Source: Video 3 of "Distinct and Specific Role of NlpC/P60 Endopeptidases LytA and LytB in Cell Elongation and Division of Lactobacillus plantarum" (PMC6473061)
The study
The authors inactivate or deplete cell-wall-cutting enzymes (the Lyt endopeptidases) in L. plantarum, a normally rod-shaped, non-sporulating Gram-positive bacterium, and examine growth, cell shape and division.

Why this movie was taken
It is a comparison for the LytA depletion movie. In strain MCD203 the chromosomal mreB1CD operon (mreB encodes an actin-like cytoskeleton protein) is under a nisin-inducible promoter. Here there is no nisin (N0), so the MreB1CD proteins are expected to run down during the film. In the matching LytA experiment, cells were grown overnight with nisin, then moved to a pad without it; the same is probably true here but is not stated. Single panel, apparently phase contrast (cells dark on a grey background), no fluorescent marker. The paper's time-lapse films use MRS-medium agarose pads and a 100x objective. No clock or scale bar is visible in the frames seen; the frame interval is not given.

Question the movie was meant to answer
What happens to cell shape, growth and division over successive generations when mreB1CD is not induced?

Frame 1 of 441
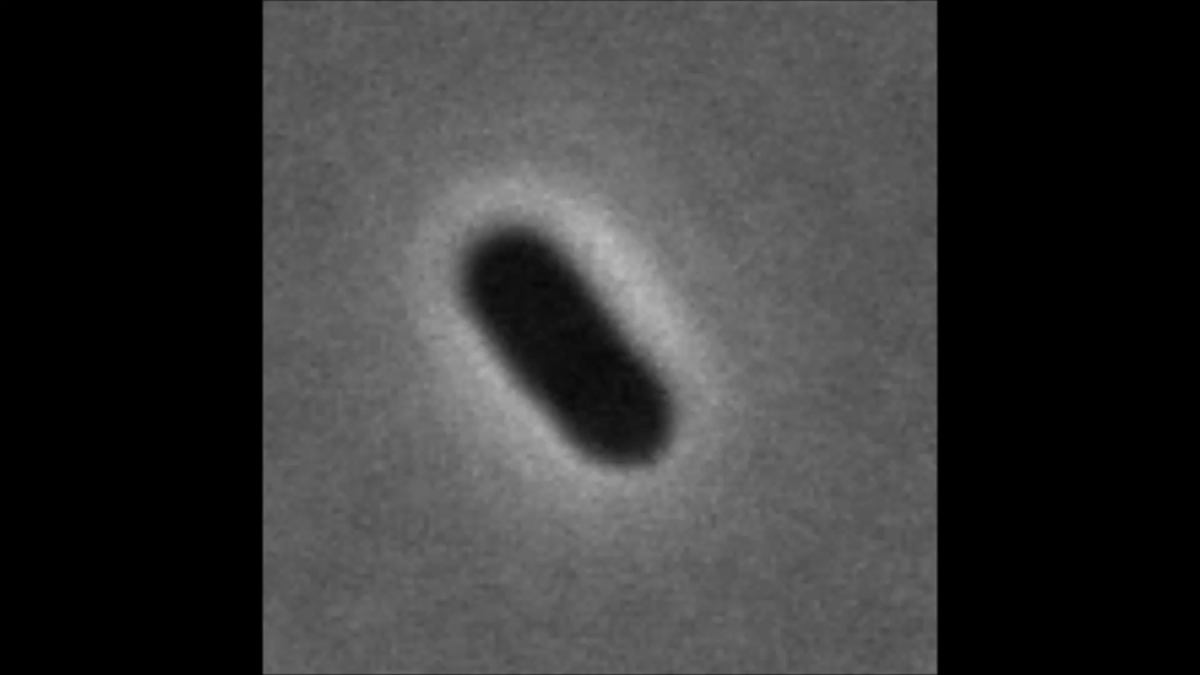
The film starts with one *L. plantarum* cell that is still a proper rod, so whatever MreB1CD it carries, or the wall built earlier under its guidance, still sets its shape. Its flanks are nearly parallel, its poles are rounded, and it is roughly two and a half times as long as wide. It is evenly dense in phase contrast, which fits an intact, cytoplasm-filled cell.

A Gram-positive rod holds this form with a thick peptidoglycan wall under turgor. In better-studied rods such as *Bacillus subtilis*, MreB filaments, with MreC and MreD, guide synthases that insert new wall around the cylinder, while hydrolases cut old strands so that it can lengthen. A separate FtsZ-directed machine builds the septum that becomes two new poles.

Without nisin, the cell should make little new MreB1CD, and its existing stock, probably left from overnight induction, should be diluted by growth and turnover. The test is whether descendants widen, round up, stop dividing or lyse, and how that compares with LytA loss. Inherited protein and old wall could delay any defect for generations. A faint dip in one flank may be an early division site, but a single frame cannot show whether the cell is growing or constricting.

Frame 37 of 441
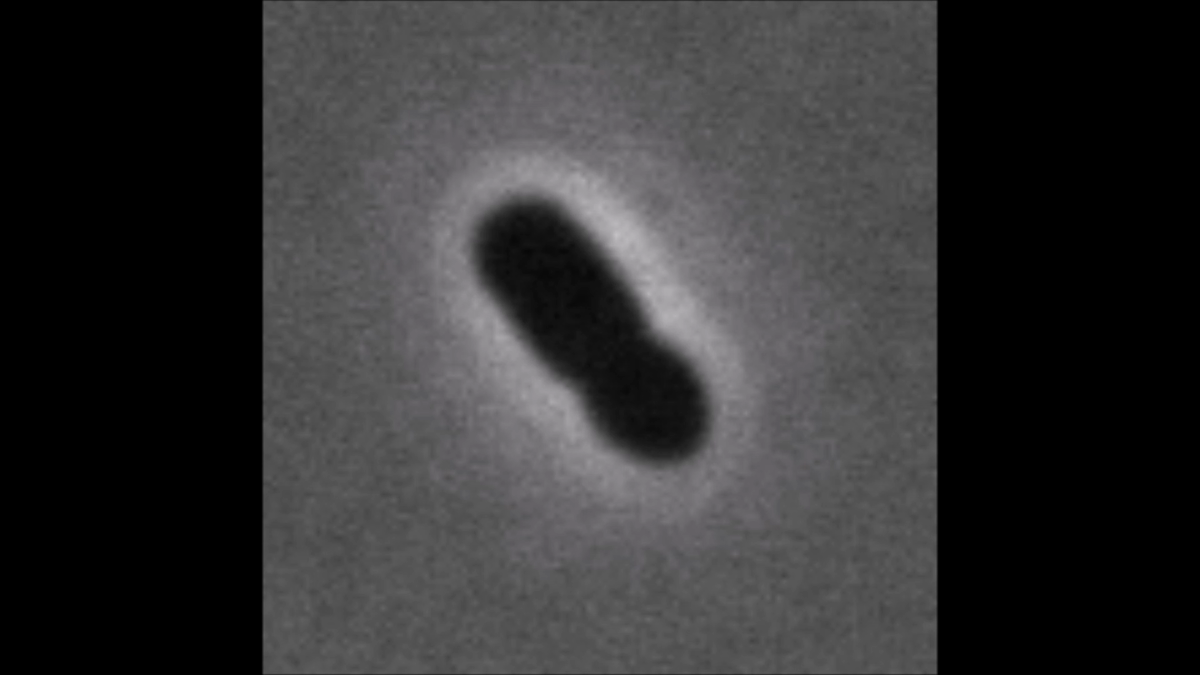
The cell is both growing and dividing, so loss of nisin has not yet stopped wall synthesis or the division machinery. It has lengthened by roughly an eighth at constant width, and the faint dip noted earlier has deepened into a waist of about three-quarters of a cell width, first clear on that flank and later on both. This supports the reading of an early division site, where FtsZ-directed synthases are probably building septal wall while hydrolases open its outer edge to shape new poles. Phase contrast cannot show whether a septum already seals the two halves, and they remain joined.

The division site is off-centre: one compartment takes about three-fifths of the length and stays rod-like, while the other is short and nearly round but no wider than its sibling. The roundness could be an early sign that falling MreB1CD leaves less guided side-wall growth, with septal synthesis and turgor rounding the short half. One unequal division could equally be ordinary variation, so later generations must decide.

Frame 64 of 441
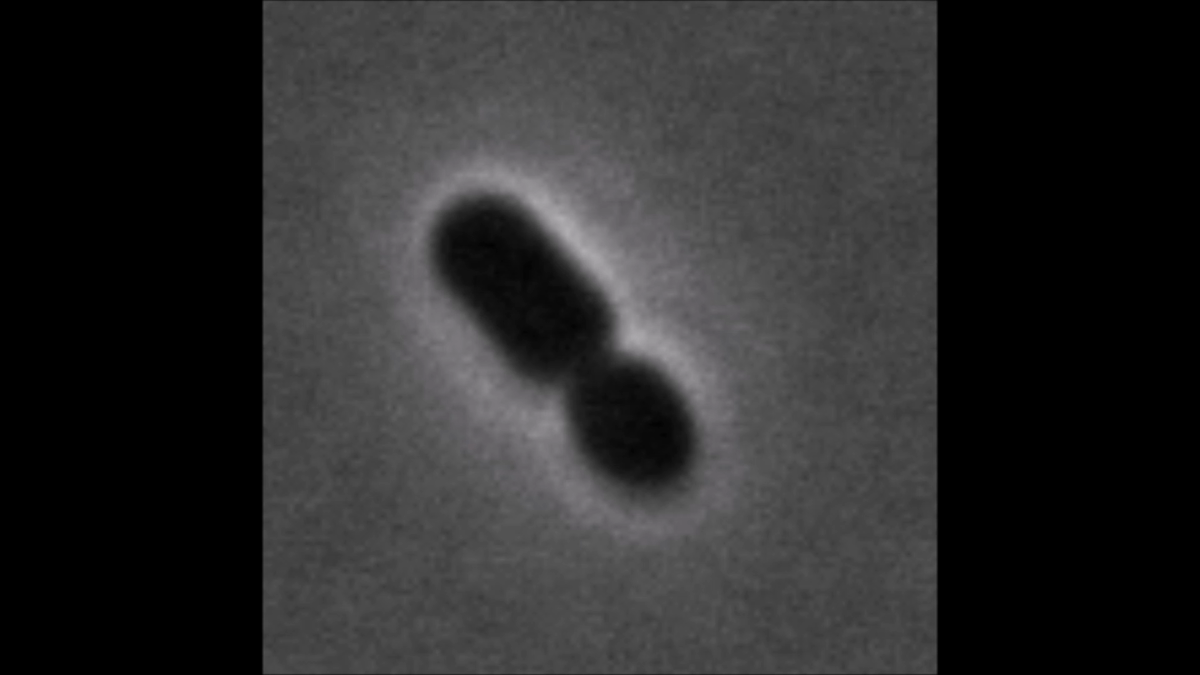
The cell is now finishing its division: the waist has pinched to a narrow neck about half the cell's width, and each side of it is curving into a new pole. The neck also looks paler than the compartments, so little or no cytoplasm probably remains across it and a septum may already be complete. Continued deepening of the cleft needs hydrolases to split the outer septal wall while turgor rounds the freed halves, so both steps still work here. The daughters stay attached, and final separation is not yet seen.

Growth continues as well, with the pair about a seventh longer. The short daughter gained proportionally most, going from nearly round to a plump oval, while its sister keeps parallel flanks. This weakens my earlier suggestion that its roundness was an early sign of MreB1CD loss, although some of its added length is new pole rather than side wall. Inherited MreB1CD may still be sufficient. Neither daughter shows lysis or clear ballooning.

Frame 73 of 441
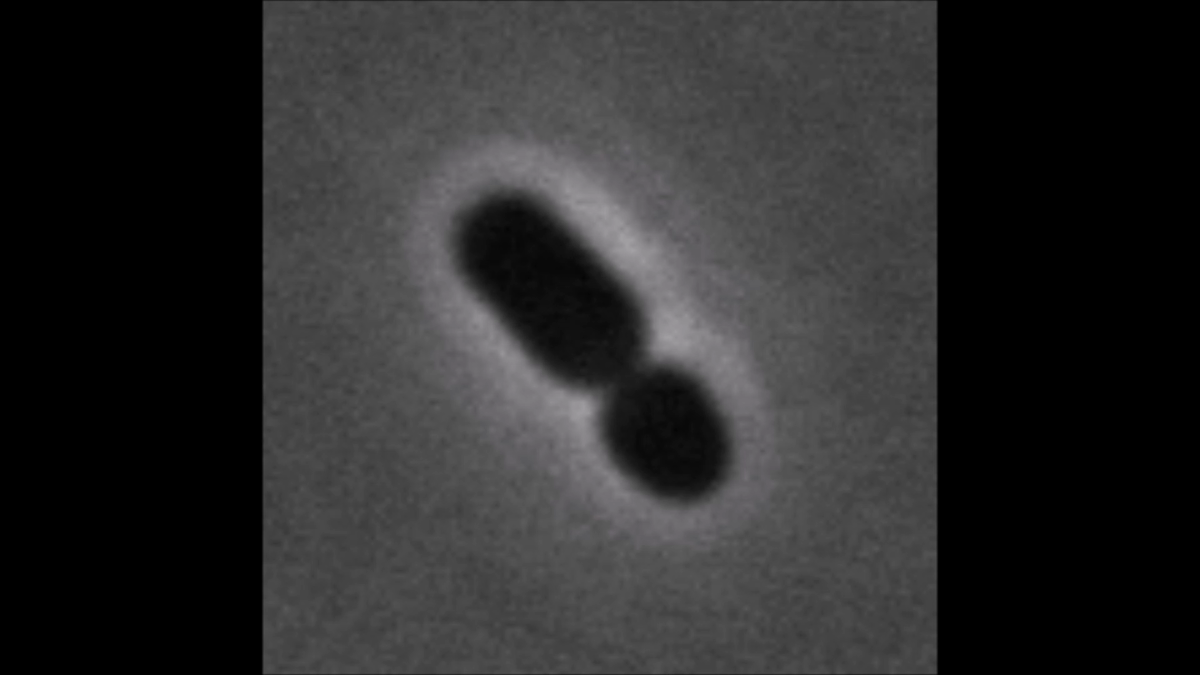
The two daughters have moved closer to full separation. The join between them has narrowed to roughly a third of a cell width, and the cleft now cuts in from both flanks, leaving each daughter with a rounder new pole. Septal hydrolases are therefore probably still splitting the shared wall from the outside in, with turgor bulging each freed half into a dome. A shift in focus sharpens the outlines here, so some of the apparent deepening may be optical. A thin wall bridge still seems to hold the pair together.

Growth over this short interval is slight: the longer daughter is perhaps a little longer, still with parallel flanks, while the short one shows no clear lengthening and remains a plump oval. Its earlier gain may therefore have been partly new pole, leaving open whether its side wall is elongating normally. Neither cell balloons or lyses, so this first division gives no firm sign that MreB1CD has become limiting.

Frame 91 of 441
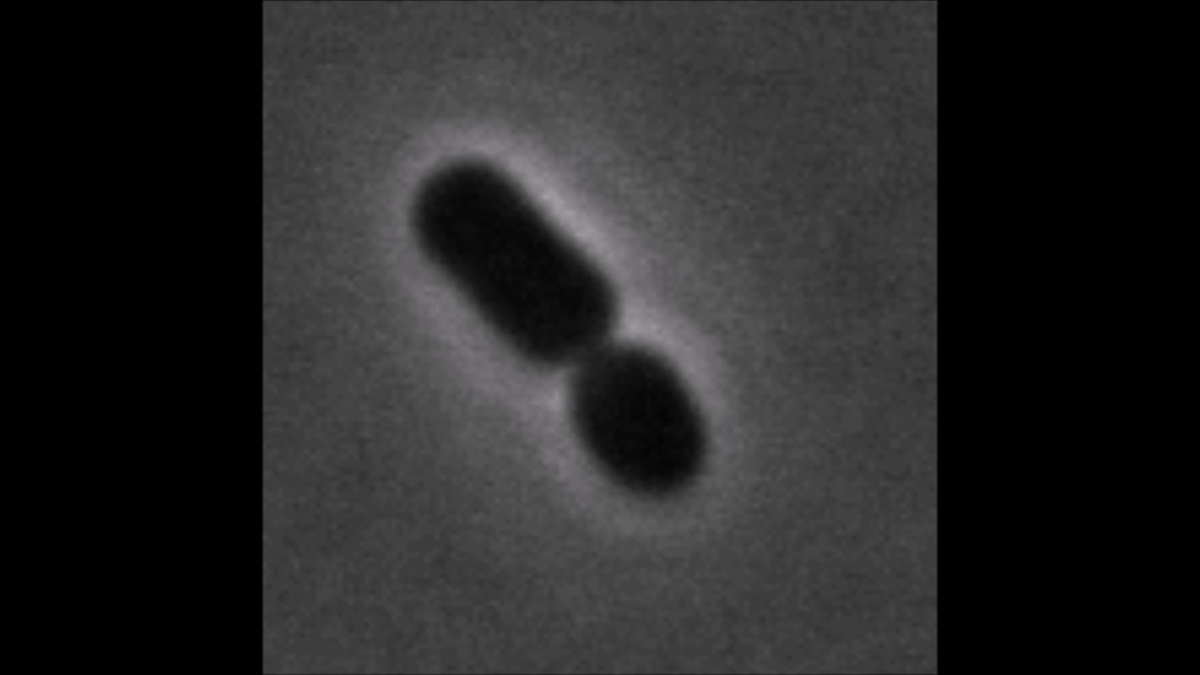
Both daughters keep growing while their separation creeps forward. The pair is about 7% longer, and the join between them has become narrower and paler, even though the outlines are slightly softer here. Septal hydrolases are therefore probably still cutting the last shared wall. How much of a bridge remains is uncertain, because phase contrast cannot distinguish a thin link from two new poles pressed together on the pad.

The short daughter has resumed clear lengthening, by roughly a tenth with little widening, so its pause in the last interval was not a lasting arrest. Its flanks are still curved, giving an oval, whereas its longer sister extends by about 5% with near-parallel sides. Growth mainly along the axis suggests that both still direct wall insertion, probably with inherited MreB1CD. The oval shape could also arise if much of the small cell's surface is polar or septum-derived wall, so it is not yet evidence of depletion. Neither cell shows a clear new constriction or lysis.

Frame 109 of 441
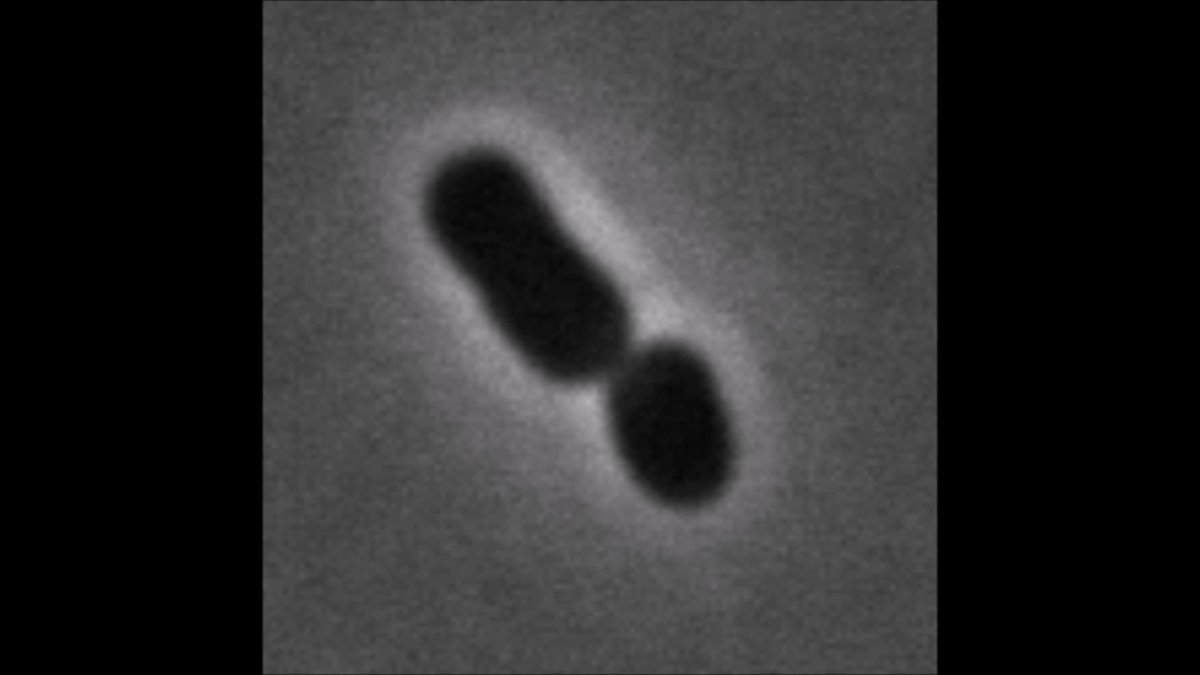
The longer daughter is starting its own division before it has fully parted from its sister. It has lengthened by a little under a tenth, and its parallel flanks now dip on both sides near mid-cell, faintly at first and clearly by the end. An FtsZ-directed machine is probably building septal wall there, so division can begin again without nisin. The site is more central than the first, which favours ordinary variation over depletion as the cause of that unequal split. The half next to the sister looks slightly wider than the outer half, perhaps an early loss of width control, but one slight difference is weak evidence.

The short daughter lengthens by about 5% without clear widening and stays oval, with no waist, as expected if it was born too small to divide yet. The sisters now meet at a sharper angle, so their remaining link probably bends like a hinge as growth pushes them, though it has not visibly broken.

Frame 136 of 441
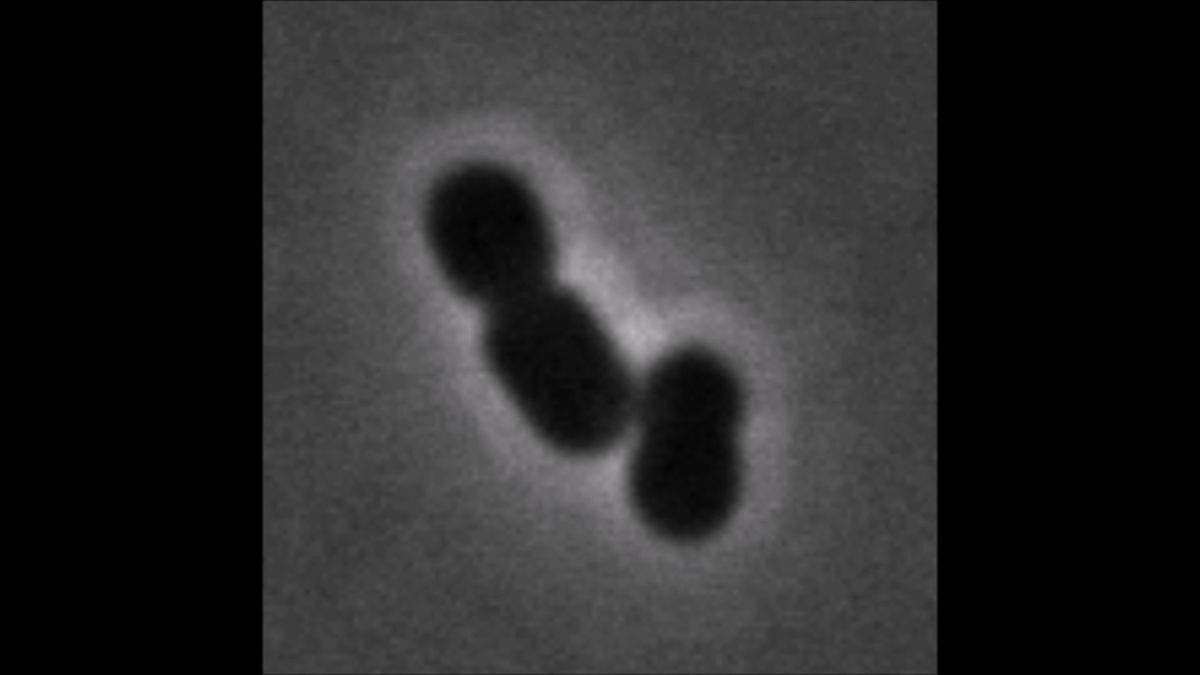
Both daughters are now dividing, so septation continues without nisin. The longer daughter's waist has deepened to about half a cell width, and its two halves are rounding as septal synthesis and hydrolysis probably shape new poles. The inner half is still elongated, but the outer half has become a short, plump oval, perhaps slightly wider.

More telling, the short daughter has lengthened by nearly a fifth with little widening, then begun its own waist, still shallow at roughly nine-tenths of its width. It starts to constrict at only about three-fifths of its sister's length, which would leave two nearly round compartments. Septation outpacing side-wall elongation would fit falling MreB1CD, and makes its oval shape more suspicious than I allowed, although its small birth size could also explain this.

The short daughter has swung so that its flank near the old junction faces its sister, with a paler gap between them. The old link is probably loosening or peeling open at one edge, but complete separation is not certain.

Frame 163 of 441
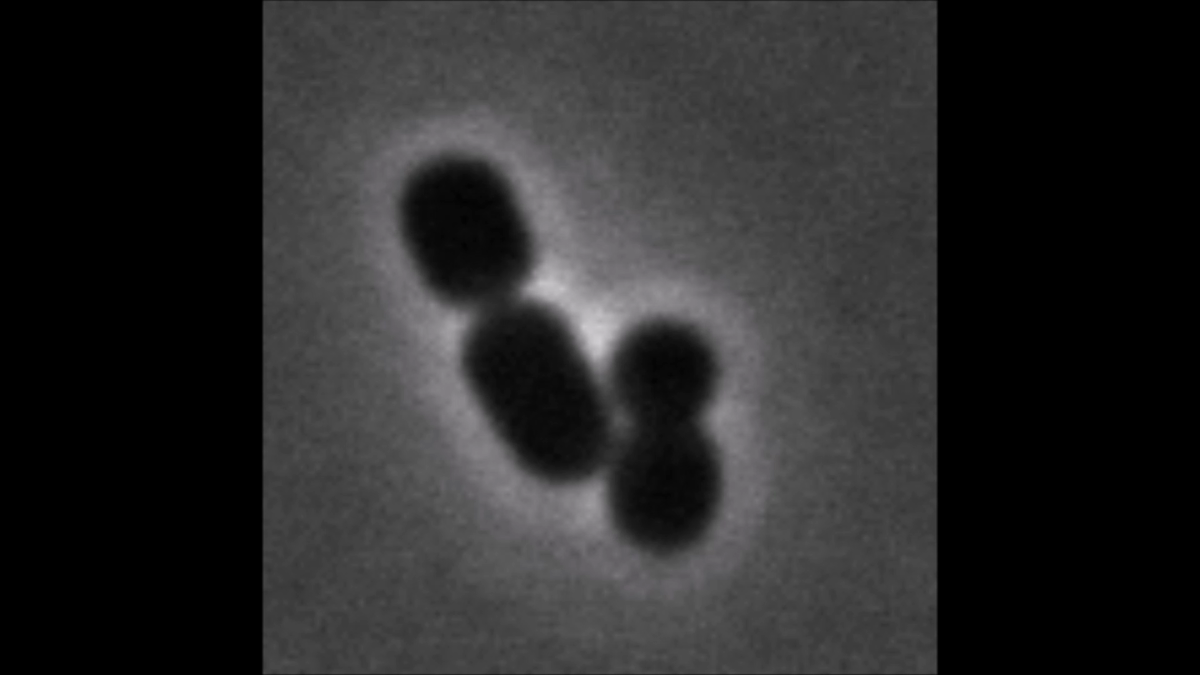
Septation is now turning two cells into four, and the products are shorter than the founding rod. The longer daughter's waist has pinched to a narrow, paler neck, so its septum is probably complete and hydrolases are splitting the outer wall. Its inner product remains a short rod with near-parallel flanks, about 1.8 times as long as wide, while the outer one is a plump oval, slightly wider.

The short daughter has lengthened by about a fifth with almost no widening, while its waist deepened steadily to a little over half a cell width. Much of that added length is probably new polar wall: one compartment is almost spherical, the other a short oval.

This fits side-wall elongation falling behind septation as MreB1CD runs down, but the unequal first division could also explain it, and the rod-like product shows that shape control is not uniformly lost. No cell visibly lyses.

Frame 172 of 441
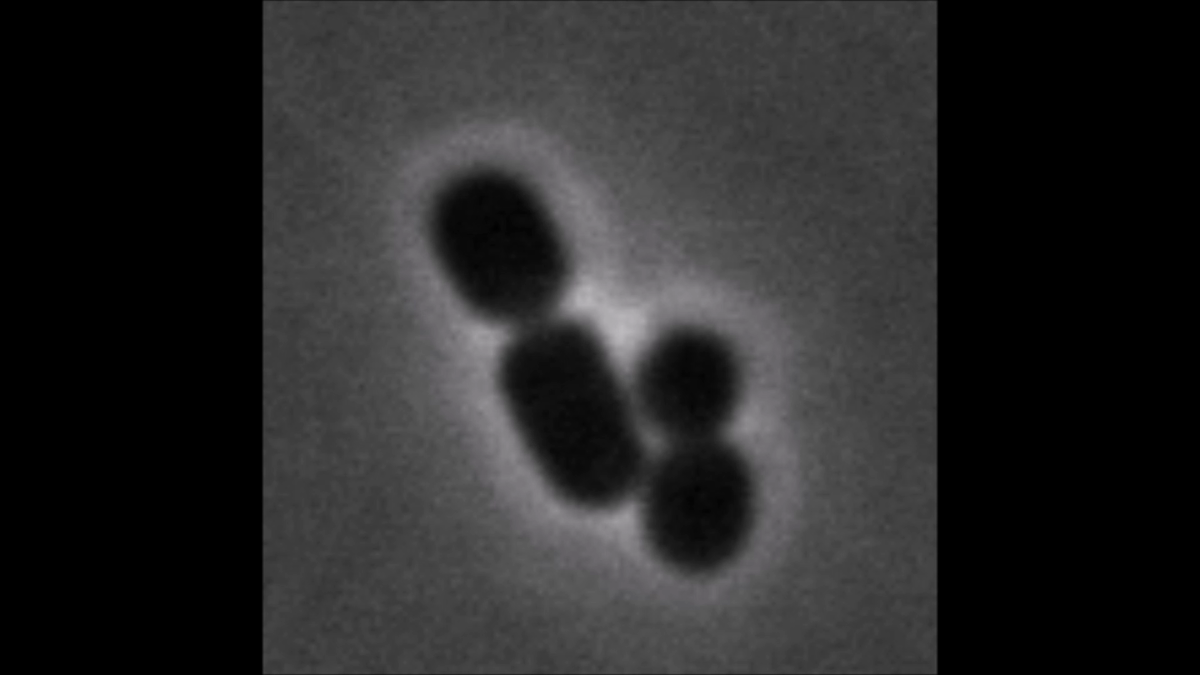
The short daughter is now nearing the end of its division, catching up with its sister. Its waist has narrowed in one step from a little over half to roughly two-fifths of a cell width or less, and has turned paler, so cytoplasm probably no longer spans it and a septum is likely complete, with hydrolases splitting its outer wall. Softer focus could account for part of that paleness. The pair is about 5% longer, but both products are short: one almost spherical, the other a stubby oval. With so little side wall between their poles, they must rely on side-wall elongation to become rods again, making them a better test of MreB1CD than their parent was.

The longer daughter's products barely grow and stay in contact at their pale neck. The inner one keeps near-parallel flanks, so rod shape persists there, probably through old wall or residual MreB1CD. Shape thus still differs between lineages, which leaves unequal division as a rival explanation. No cell balloons or lyses.

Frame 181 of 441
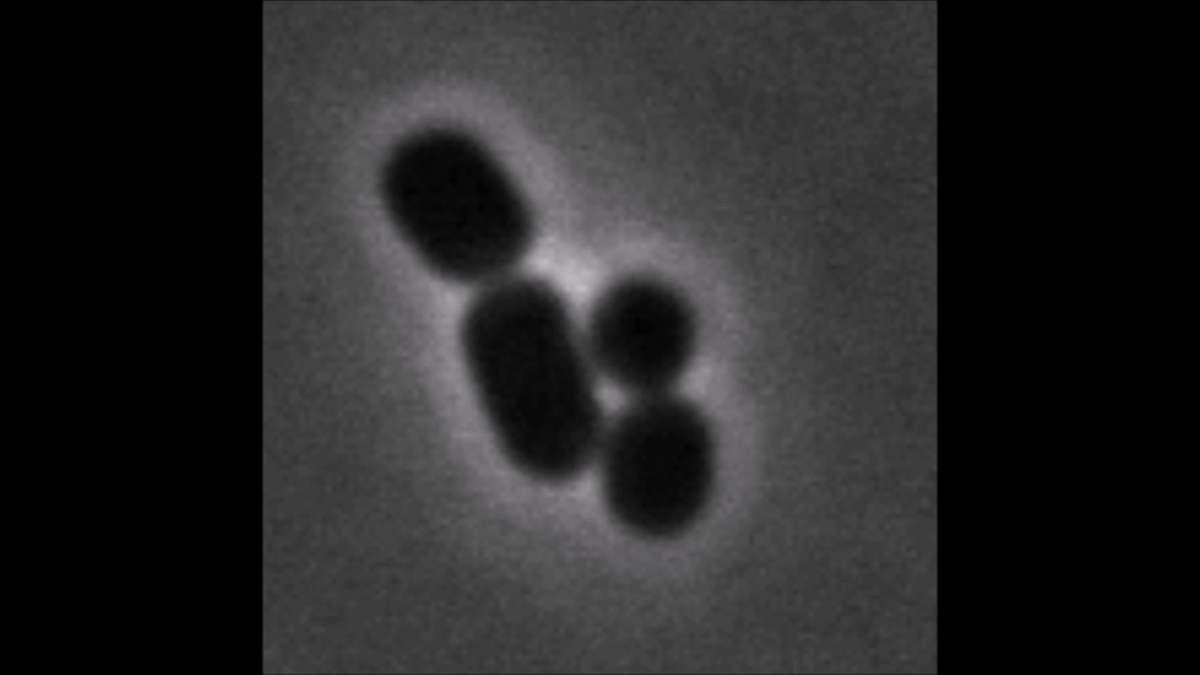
All four cells keep growing, mostly along their axes, so directed side-wall insertion has not visibly failed. The inner product of the longer daughter lengthens by about 5% with little change in width, and its plump outer sister lengthens about as much and now shows straighter flanks. That sister is therefore becoming a short, wide rod rather than a sphere, which weakens my earlier hint that its plumpness signalled lost width control. Residual MreB1CD is probably still guiding new wall.

The two short cells are now parting. Their neck narrows to a quarter of a cell width or less, and a clear space has opened beside it, as expected if hydrolases keep trimming the outer septal wall while the new poles round up. The smaller stays nearly spherical but is slightly bigger; the other gains only a few per cent. Neither has yet rebuilt an obvious cylinder.

The longer daughter's products now bend at their join, so the septal bridge probably acts as a hinge while growth pushes them apart. No cell lyses.

